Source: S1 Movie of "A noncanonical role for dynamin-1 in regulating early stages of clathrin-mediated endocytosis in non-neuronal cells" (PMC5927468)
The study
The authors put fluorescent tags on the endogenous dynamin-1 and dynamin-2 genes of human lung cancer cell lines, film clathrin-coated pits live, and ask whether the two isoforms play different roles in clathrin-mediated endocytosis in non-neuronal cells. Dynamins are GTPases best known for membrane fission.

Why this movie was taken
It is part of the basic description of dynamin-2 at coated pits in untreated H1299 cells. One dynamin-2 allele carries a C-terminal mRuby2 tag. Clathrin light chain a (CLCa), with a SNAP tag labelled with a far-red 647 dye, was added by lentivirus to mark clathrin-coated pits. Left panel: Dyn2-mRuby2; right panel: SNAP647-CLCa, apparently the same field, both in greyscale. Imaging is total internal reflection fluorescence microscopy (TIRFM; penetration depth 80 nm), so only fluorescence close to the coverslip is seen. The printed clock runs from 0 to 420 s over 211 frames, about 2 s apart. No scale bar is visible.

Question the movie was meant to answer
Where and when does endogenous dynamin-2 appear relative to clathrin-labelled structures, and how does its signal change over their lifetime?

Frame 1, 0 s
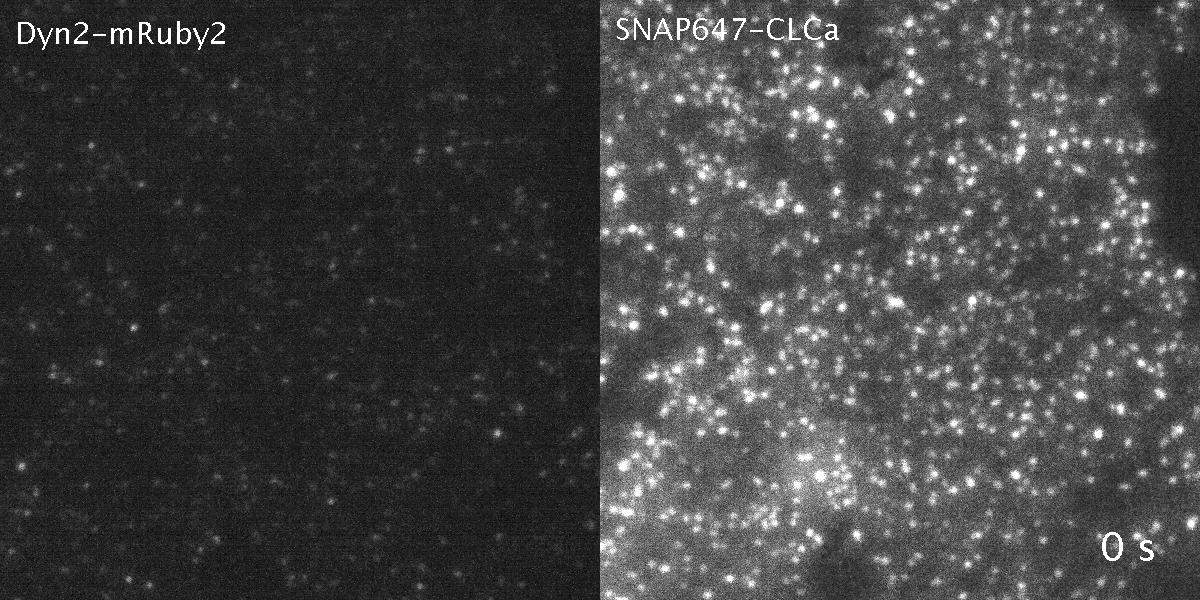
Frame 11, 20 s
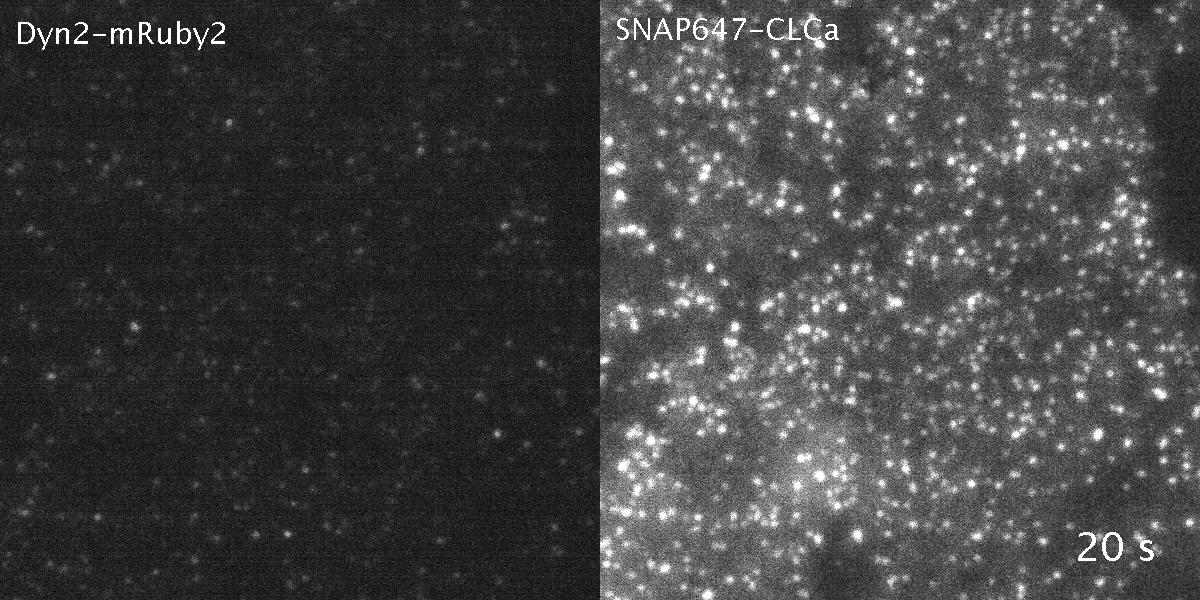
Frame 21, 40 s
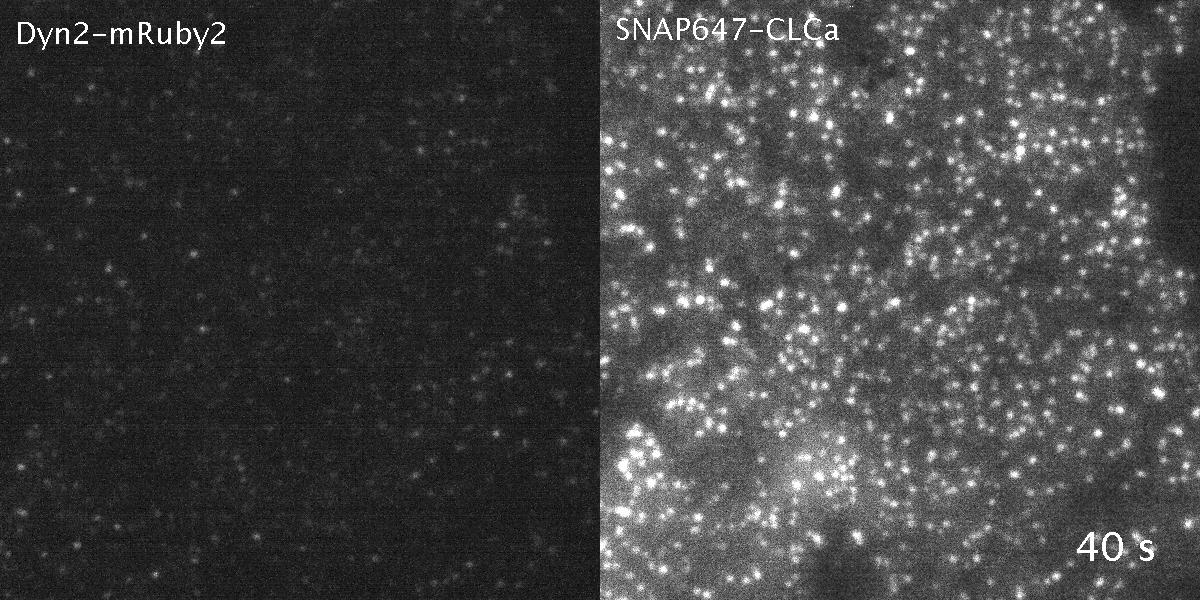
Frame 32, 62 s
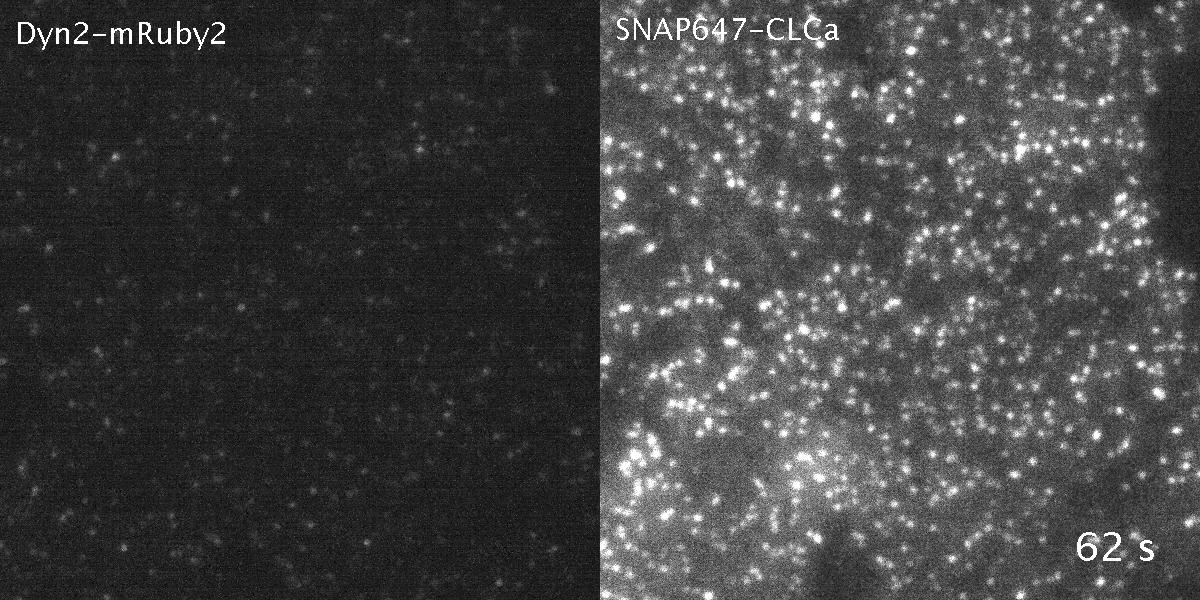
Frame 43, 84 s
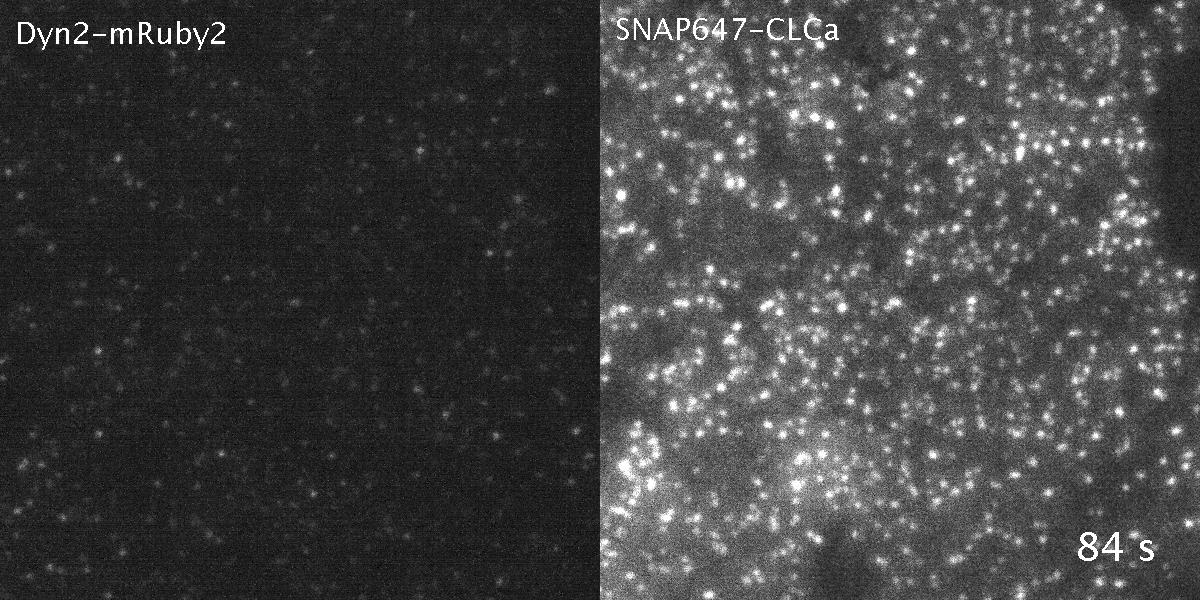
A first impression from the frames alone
A strong dynamin-2 burst does not predict that its coat will disappear. The notes' measurement is that about 3% of the strongest Dyn2-mRuby2 bursts are followed within seconds by loss of more than half the clathrin, the same as at equally bright coats without a burst. One large coat flares at 352-354 s and is still bright at 390 s. In the standard picture a dynamin peak marks scission and loss of the coat. Possible readings are failed scission attempts, vesicles shed from a coat that stays, early non-fission binding, exchange on flat plaques, or noise peaks in a dim signal. Averaged coat endings still show a modest dynamin rise about 4 s before clathrin falls, so the coupling may be real but hidden among many unproductive visits.

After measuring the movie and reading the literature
Dynamin-2 bursts usually leave the clathrin coat behind
In this movie only 15 of 1,261 strong flashes of the membrane-cutting protein dynamin-2 on isolated clathrin coats were followed within 10 seconds by clean loss of the coat, although on long-lived coats sustained flashes are, on average, followed by a small partial loss of clathrin, much as earlier work on vesicles leaving surviving coats would predict.

What could not be tested comes first. No scission marker is present, so no burst here can be called a scission event or a failed one, and S1 is a single movie.

Dynamin-2 is expected to peak as a clathrin-coated pit is cut off and vanishes. The first reader noticed that strong bursts do not predict that vanishing, and the pixels agree. The peaks are signal: 6,247 exceed ten times background noise and none does in the inverted image. Of 1,261 strong bursts on isolated coats, 15 were followed by a clean coat ending within 10 s. Per frame the rate is 0.6%, against 1.6% expected from clathrin brightness alone. The test can see coupling: a strong artificial burst in one tenth of real endings triples the rate. The 352-354 s coat stays bright to the last frame.

Why? Dyn2 level follows clathrin brightness and lifetime, and 88% of the strongest frames lie on coats lasting at least 120 s, which supply 69% of all frames. A high threshold picks big, stable coats. Many S1 bursts are single frames with little memory, so noise, blinking or very brief visits contribute.

Yet there is some coupling. On coats lasting two minutes or more, clathrin rises before a sustained burst and falls within about 10 s after it; rotated traces and neighbouring coats do not. It is an average effect: 239 of 408 bursts in S1 and 112 of 171 in S3 show a fall, against about 45% by chance, and it persists when bursts with moving coats are removed. Against it, the lasting loss in S1 is small, one-frame bursts show none, and S1 has no dose response. I infer that part of a coat leaves as a vesicle. A separate pit too close to resolve explains S1 about as well, and a centroid test did not decide. Thus 'does not predict disappearance' holds in this movie; 'no coupling' does not.

The paper averages dynamin over coats that end within 120 s and reports a late rise and fluctuations. It asks the opposite conditional question, so there is no contradiction. The terminal rise in this movie is weaker, about 2.4 to 3.1-3.6 units, and large bursts are no commoner at endings than earlier.

The biology is largely known: with a scission assay, Taylor and colleagues saw coats survive scission, with dynamin peaking and flickering there, and plaques recruit more dynamin-2 than pits. What is left is a reverse count for endogenous dynamin-2 in one H1299 movie, supported by one A549 movie.

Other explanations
Likelihoods overlap; several can hold together.
(a) Noise, mRuby2 blinking or visits under 2 s make up many S1 'bursts' (60%). For: autocorrelation of D at 2 s is 0.094 in S1 (0.348 in S3); shuffling frames inside 20-s blocks gives 3,608 peaks >15 against 3,462 real; frame variance grows with mean D. Against as the whole answer: 3-frame means >15 number 3,264 against 3,079 (SD 30), and bursts align with clathrin change. The three sources cannot be separated in a rescaled AVI.
(b) A short-lived pit beside a stable coat, unresolved (40%). For: near-symmetric S1 clathrin transient. Test run: in S1 bursts with drop >20% (n=99) dynamin lies 0.51 px from the clathrin centre before and 1.04 px after, and the centroid moves 0.83 px; but rotated drops move 0.75 px, and in S3 the move is 0.50 px (rotated 0.58). The test does not separate this from shedding by the same coat.
(c) Flat plaques holding or exchanging dynamin (30%): PMC2731173 finds higher peak dynamin-2 on plaques than on pits; curvature not visible here.
(d) Failed scission attempts (15%): fits bursts with no clathrin change; no scission readout.
(e) Registration, focus or bleed-through (under 5%): offset below 1 px, lag 0, neighbours flat, no clathrin jump in the brightest example.
(f) Weak terminal signal because one allele is tagged and faint or abortive coats are tracked: cannot be excluded.

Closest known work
Nearest: PMC3062526 (Taylor 2011, opened by passages). pH-switch scission assay in NIH-3T3: coats may persist after scission ('non-terminal'); dynamin peaks there too, flickers before and continues after; clathrin builds, peaks at scission and drops. Same: dynamin peaks on surviving coats and the clathrin rise and fall. Differs: overexpressed dynamin1/2-mCherry and a true scission marker.
PMC3323523 (Taylor 2012, opened by passages): flickering and one to three scission events per coat, overexpressed Dyn1.
PMC2731173 (Saffarian 2009, opened by passages): dynamin2-EGFP at pits and plaques, higher on plaques, strongest just before uncoating.
PMC2409078 (Rappoport 2008, opened by passages): dynamin aligned to disappearing clathrin spots, the conventional conditioning.
Left as new: only the reverse count (what follows a burst) for tagged endogenous Dyn2 in one H1299 movie, with one A549 movie in support. Reports on genome-edited Dyn2 by other groups did not appear in the searches and were not opened, so priority over them is unchecked.

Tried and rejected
Controls with no dynamin peak above 4 SD lose about 26%, which would exaggerate the effect; most such coats are faint, so not used. A terminal burst was sought by end-aligned means, earlier windows of the same tracks and within-track ranks: at most a small rise. In coats that live 20-120 s and end cleanly, the chance of ending within 10 s is flat at about 24-33% whatever the D; the top bin (33%, 33 frames, 18 tracks) has expected 29%, and other bins have no valid expectation. Shot noise from pixel residuals was not used: the movie is enlarged and rescaled. The centroid test for a neighbouring pit was inconclusive. Edge-cut tracks hold 89% of D>18 frames, but also 67% of all frames, so that figure alone overstates the selection.

